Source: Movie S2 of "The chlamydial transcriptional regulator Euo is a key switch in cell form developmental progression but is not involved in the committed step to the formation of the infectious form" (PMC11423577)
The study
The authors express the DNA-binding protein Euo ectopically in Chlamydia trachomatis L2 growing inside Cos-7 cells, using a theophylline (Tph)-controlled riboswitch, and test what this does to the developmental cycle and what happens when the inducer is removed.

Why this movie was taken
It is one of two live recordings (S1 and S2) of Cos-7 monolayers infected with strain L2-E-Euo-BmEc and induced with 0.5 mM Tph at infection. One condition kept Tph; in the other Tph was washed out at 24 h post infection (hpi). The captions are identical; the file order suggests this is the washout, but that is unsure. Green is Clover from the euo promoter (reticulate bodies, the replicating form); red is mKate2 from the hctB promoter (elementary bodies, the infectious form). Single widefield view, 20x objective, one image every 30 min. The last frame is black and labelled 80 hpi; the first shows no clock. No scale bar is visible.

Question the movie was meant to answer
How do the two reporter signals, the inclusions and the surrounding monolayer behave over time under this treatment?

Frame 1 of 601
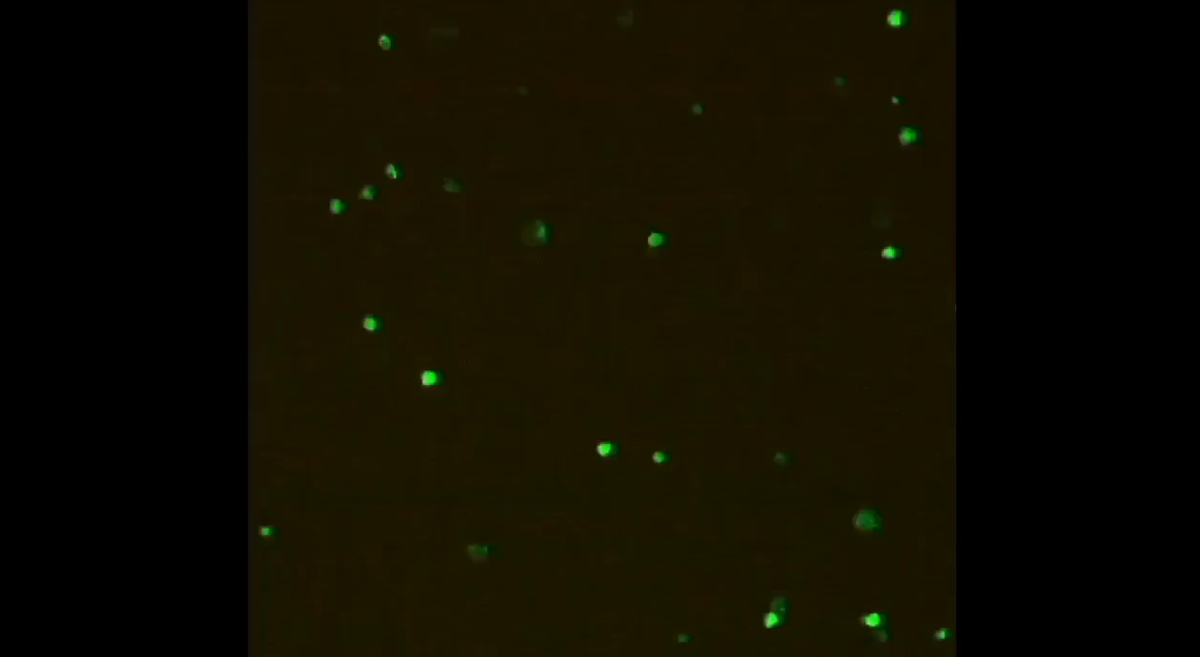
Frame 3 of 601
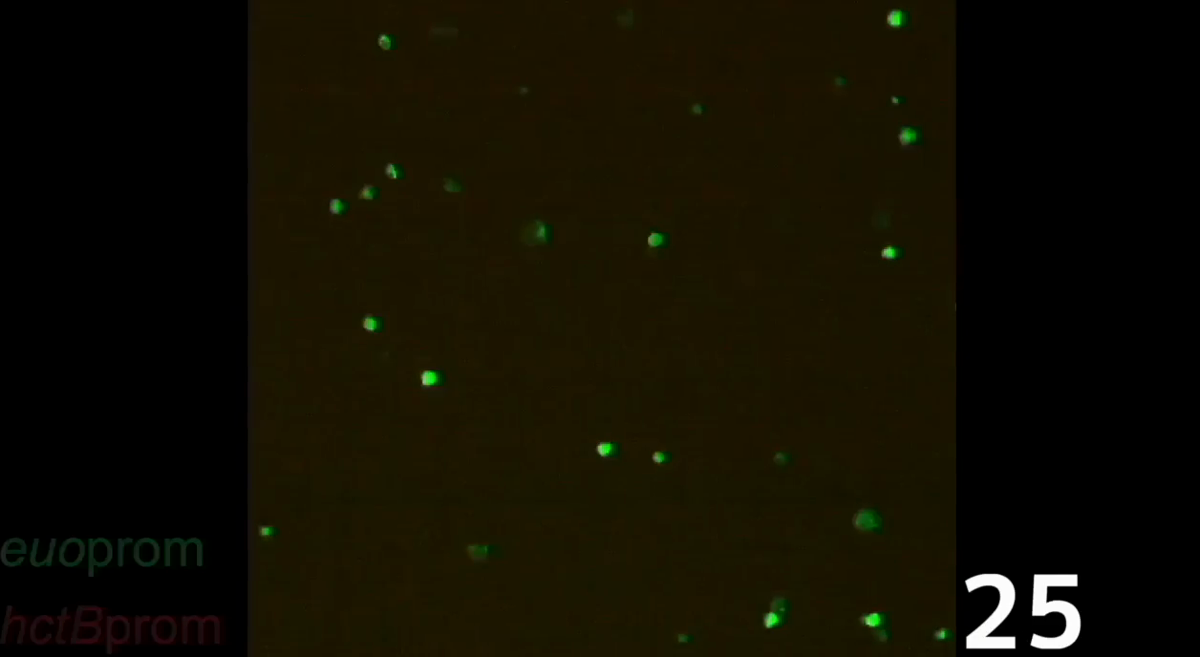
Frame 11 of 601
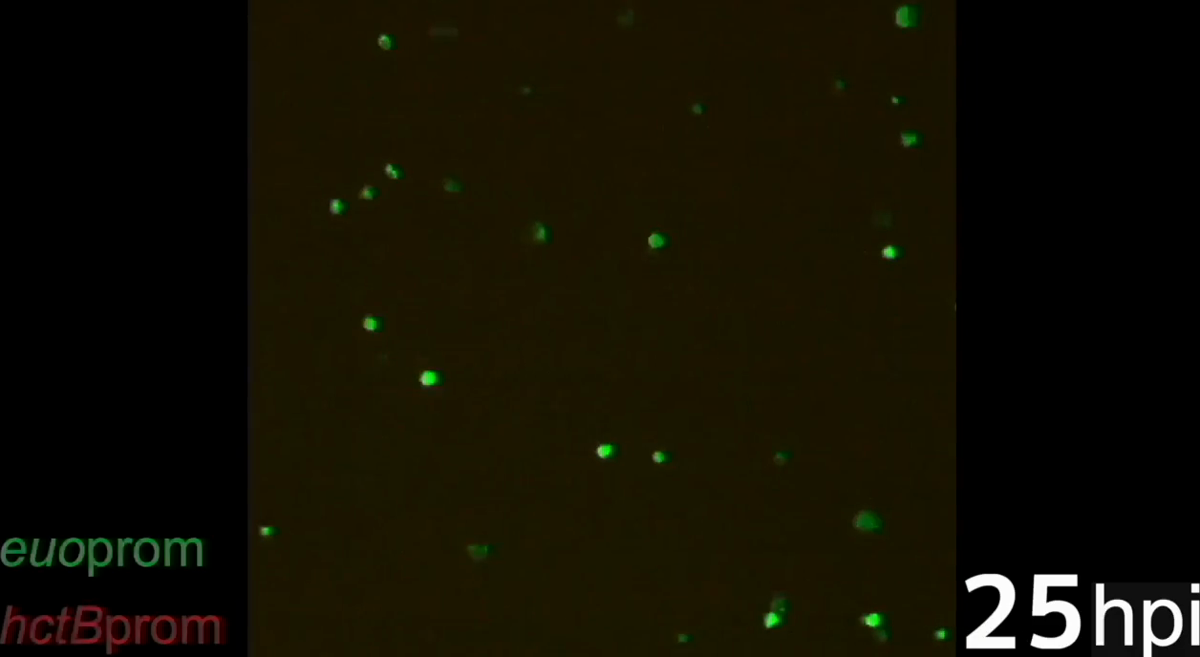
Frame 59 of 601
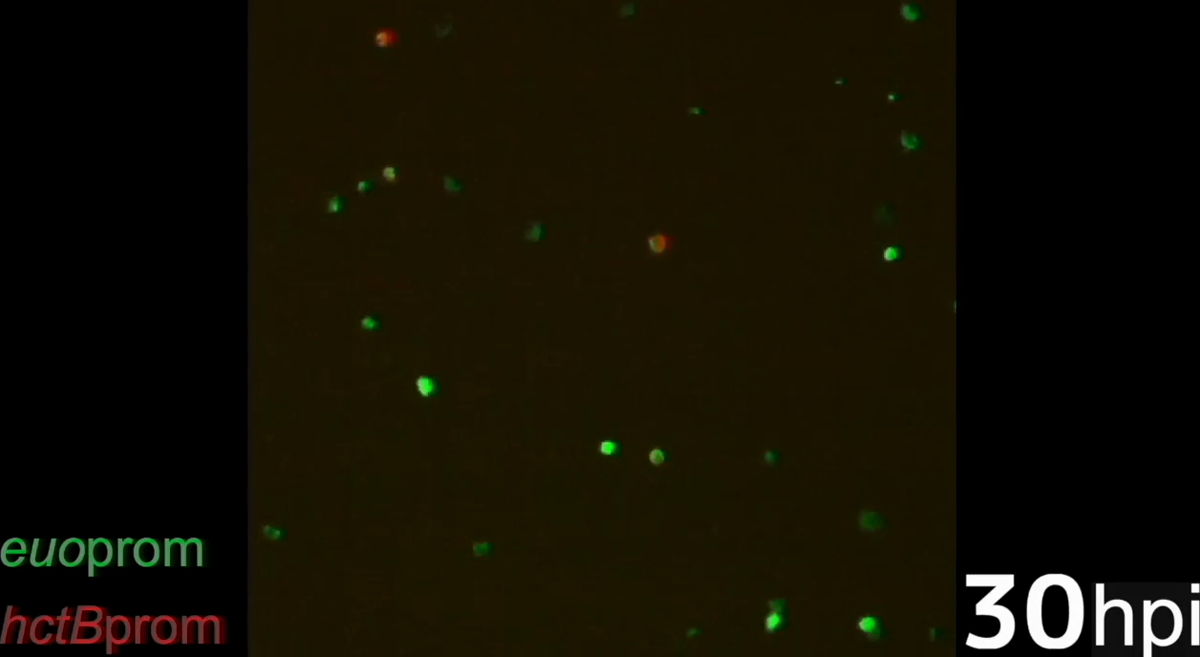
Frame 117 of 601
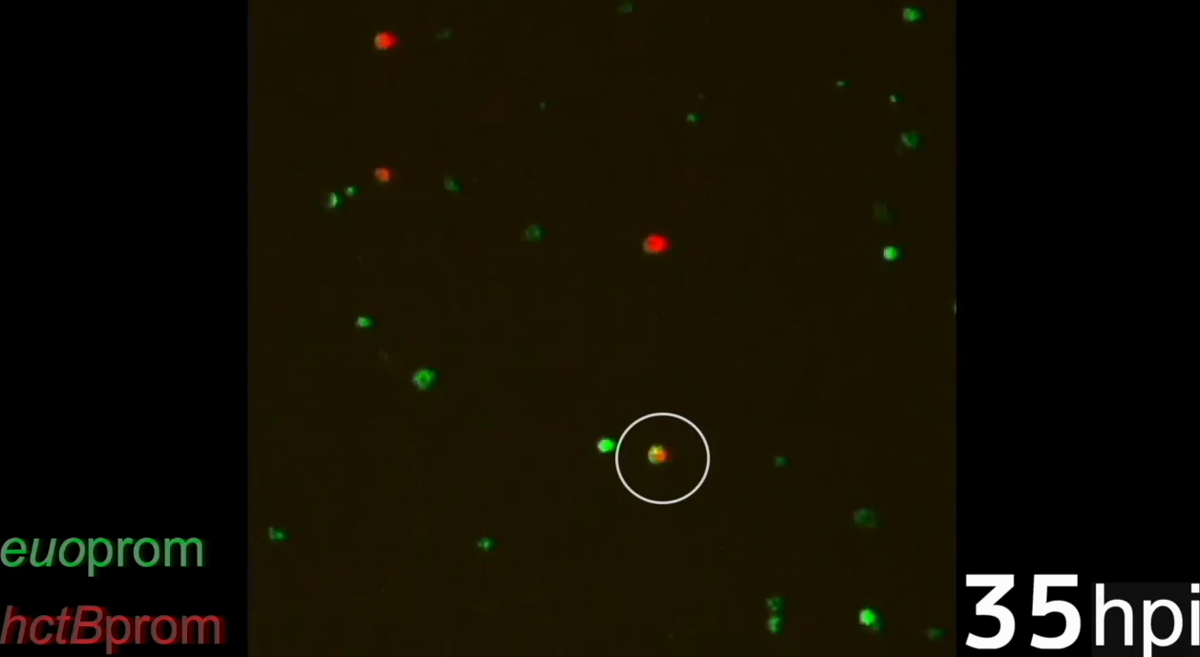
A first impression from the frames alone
Inclusions that recover are not the brightest ones; the strongest Clover inclusions stay unconverted. Seen: at frame 1 the later converters are small or intermediate in Clover, and in the early still (frame 567) the future mixed inclusion is one of the faintest bodies. The brightest bodies at frame 1 stay Clover-only for the whole recording, including the bright neighbour of the mixed inclusion in the same medium, and several lose signal. All three inclusions that became visible late also convert. Inference: ability to make EBs after washout may fall with RB load, time spent under Euo, or ectopic Euo dose, giving a window after which blocked inclusions do not recover. Different plasmid copy number or theophylline uptake by the host cell are alternatives, but the side-by-side pair argues against a difference in the medium.

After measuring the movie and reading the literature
Most inclusions that fail to recover collapse early
After the Euo inducer is removed, the four bacteria-filled inclusions that turn on the infectious-form reporter are not the brightest green ones, but about two thirds of the rest lose their signal within hours whatever their brightness, and too few intact ones remain to show that brightness blocks recovery.

What failed comes first. I expected Movie S1, with theophylline kept, to show less inclusion collapse than the washout in S2. With the same measure on compact, unconverted bodies, 6 of 14 collapse by 27 hpi in S2 and 2 of 14 in S1 (p=0.21); at 30 hpi it is 5 and 3 (p=0.68). One field per condition cannot show that washout causes the collapse; that rests on the paper's own count.

The first reader saw that the inclusions that recover are not the brightest, and proposed that a heavy bacterial or Euo load closes a recovery window. The ranking is partly real. In the early image spliced in at frame 567, the four converters rank 17th, 22nd, 25th and 29th of 32, and none of the top 16 converts (chance 0.051; rank test p=0.135). By frame 1 the difference is gone: ranks 10 to 15 of 29, p=0.65. The bright neighbour of the mixed inclusion indeed never reddens beyond bleed-through.

The explanation is not supported. Of 26 tracked non-converters, 16 to 20, depending on the measure, have lost over 40% of their Clover by 30 hpi. Many turn from compact bodies into large, dim, immobile remnants. This loss is unrelated to starting Clover (p=0.09-0.92). Against the 6 to 10 non-converters still intact, converters are not significantly dimmer (p=0.11-0.37), and three of nine intact failures are no brighter than the converters. The mixed inclusion carries 32,306 units of Clover while red, more than its neighbour's 29,105 at frame 1. The three late inclusions appear at new positions at 36-43 hpi, so they are not recoveries of blocked ones.

Collapse is seen; death and its cause are inferred. The paper reports hctB recovery in 'a subset of inclusions', with about 35% lysis within three hours of washout, 12% with inducer and 1% untreated, as the likely reason for partial recovery. It does not rank inclusions by Clover in the text and figures I opened. Earlier single-inclusion work found that infection dose does not shift EB-reporter onset and that lysis masks single-inclusion kinetics.

What is left is small: two of 26 non-converters, bodies 16 and 20, stay intact and bright for at least 30 h and never switch. A self-sustaining Euo state could do this, but Figure 7 shows ectopic Euo nearly gone within two hours and native euo mRNA falling, so I give it 6%. I regard the finding as mostly ordinary: a small-sample ranking over a collapse already described in the paper.

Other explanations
1. Recovery window set by RB load or time under Euo (first reader), about 8%. For: frame-567 ranks; bodies 16 and 20. Against: no difference at frame 1 (p=0.65) or against intact non-converters (p=0.11-0.37); dim intact ones also fail; the mixed inclusion converts at equal Clover. RB number was not measured.

2. Euo dose or Tph retention differs between inclusions, about 10%. For: induction raises mean euoprom-Clover more than twofold (Fig. 2D), so Clover may partly report Euo; hctB repression depends on dose (Fig. 6); converters pass red/green 0.4 at 26-30 hpi, early against the stated ~8 h, as weakly arrested inclusions might. Against: in Fig. 7B Euo-FLAG is nearly gone 2 h after washout, with a tight spread over eight inclusions, and native euo mRNA falls too (7F). Euo per inclusion in this movie is untested.

3. Reporter or plasmid defect in single inclusions, about 5%. Untested.

4. Chance with n=4, overlapping all the above: p from 0.05 to 0.65 by frame and measure.

5. Display artefact as the main cause, unlikely: few pixels reach 240 at frame 1 and the red measure finds converters. Unknown gamma, codec smear and chromatic offset make sums approximate and can mimic brief peak loss.

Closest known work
Nearest: PMC11423577 (source, opened in passages). Same movie; a subset converts and lysis is named as the cause of incomplete recovery. Left as new: only the Clover ranking (4 converters, one field, not significant in most tests) and two intact bright non-converters.

PMC7567582 (opened, passages): single-inclusion euoprom-Clover/hctBprom-mKate2 tracking; EB-reporter onset independent of MOI; lysis and reinfection mask single-inclusion kinetics. No Euo block.

PMC2769264 (opened, passages): time-lapse recovery after penicillin removal; a different block.

Not opened, abstract openings only: PMC10653925 (Euo represses late genes), PMC5752669 and PMC12279117 (conversion tied to RB size).

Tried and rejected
- Rank tests at frame 1: no difference.
- Growth from frame 567 to frame 1 as predictor: converters 1.22-3.19, surviving non-converters up to 1.71, overlapping.
- Starting Clover as predictor of collapse: none.
- Matched collapse test S2 v S1: excess not significant, 6/14 v 2/14 then 5/14 v 3/14. This removed S1 as support for washout-specific lysis in my first draft.
- Single-crossing peak loss as the only collapse measure: flags bodies 12 and 24, whose summed Clover persists; now given as a range.
- Red in body 20 near 35-45 hpi: drawn circle and spill-over. Signal jumps in body 2 and 'sec130': drawn circles.
- Late inclusions as recovered bodies: rejected, new positions.

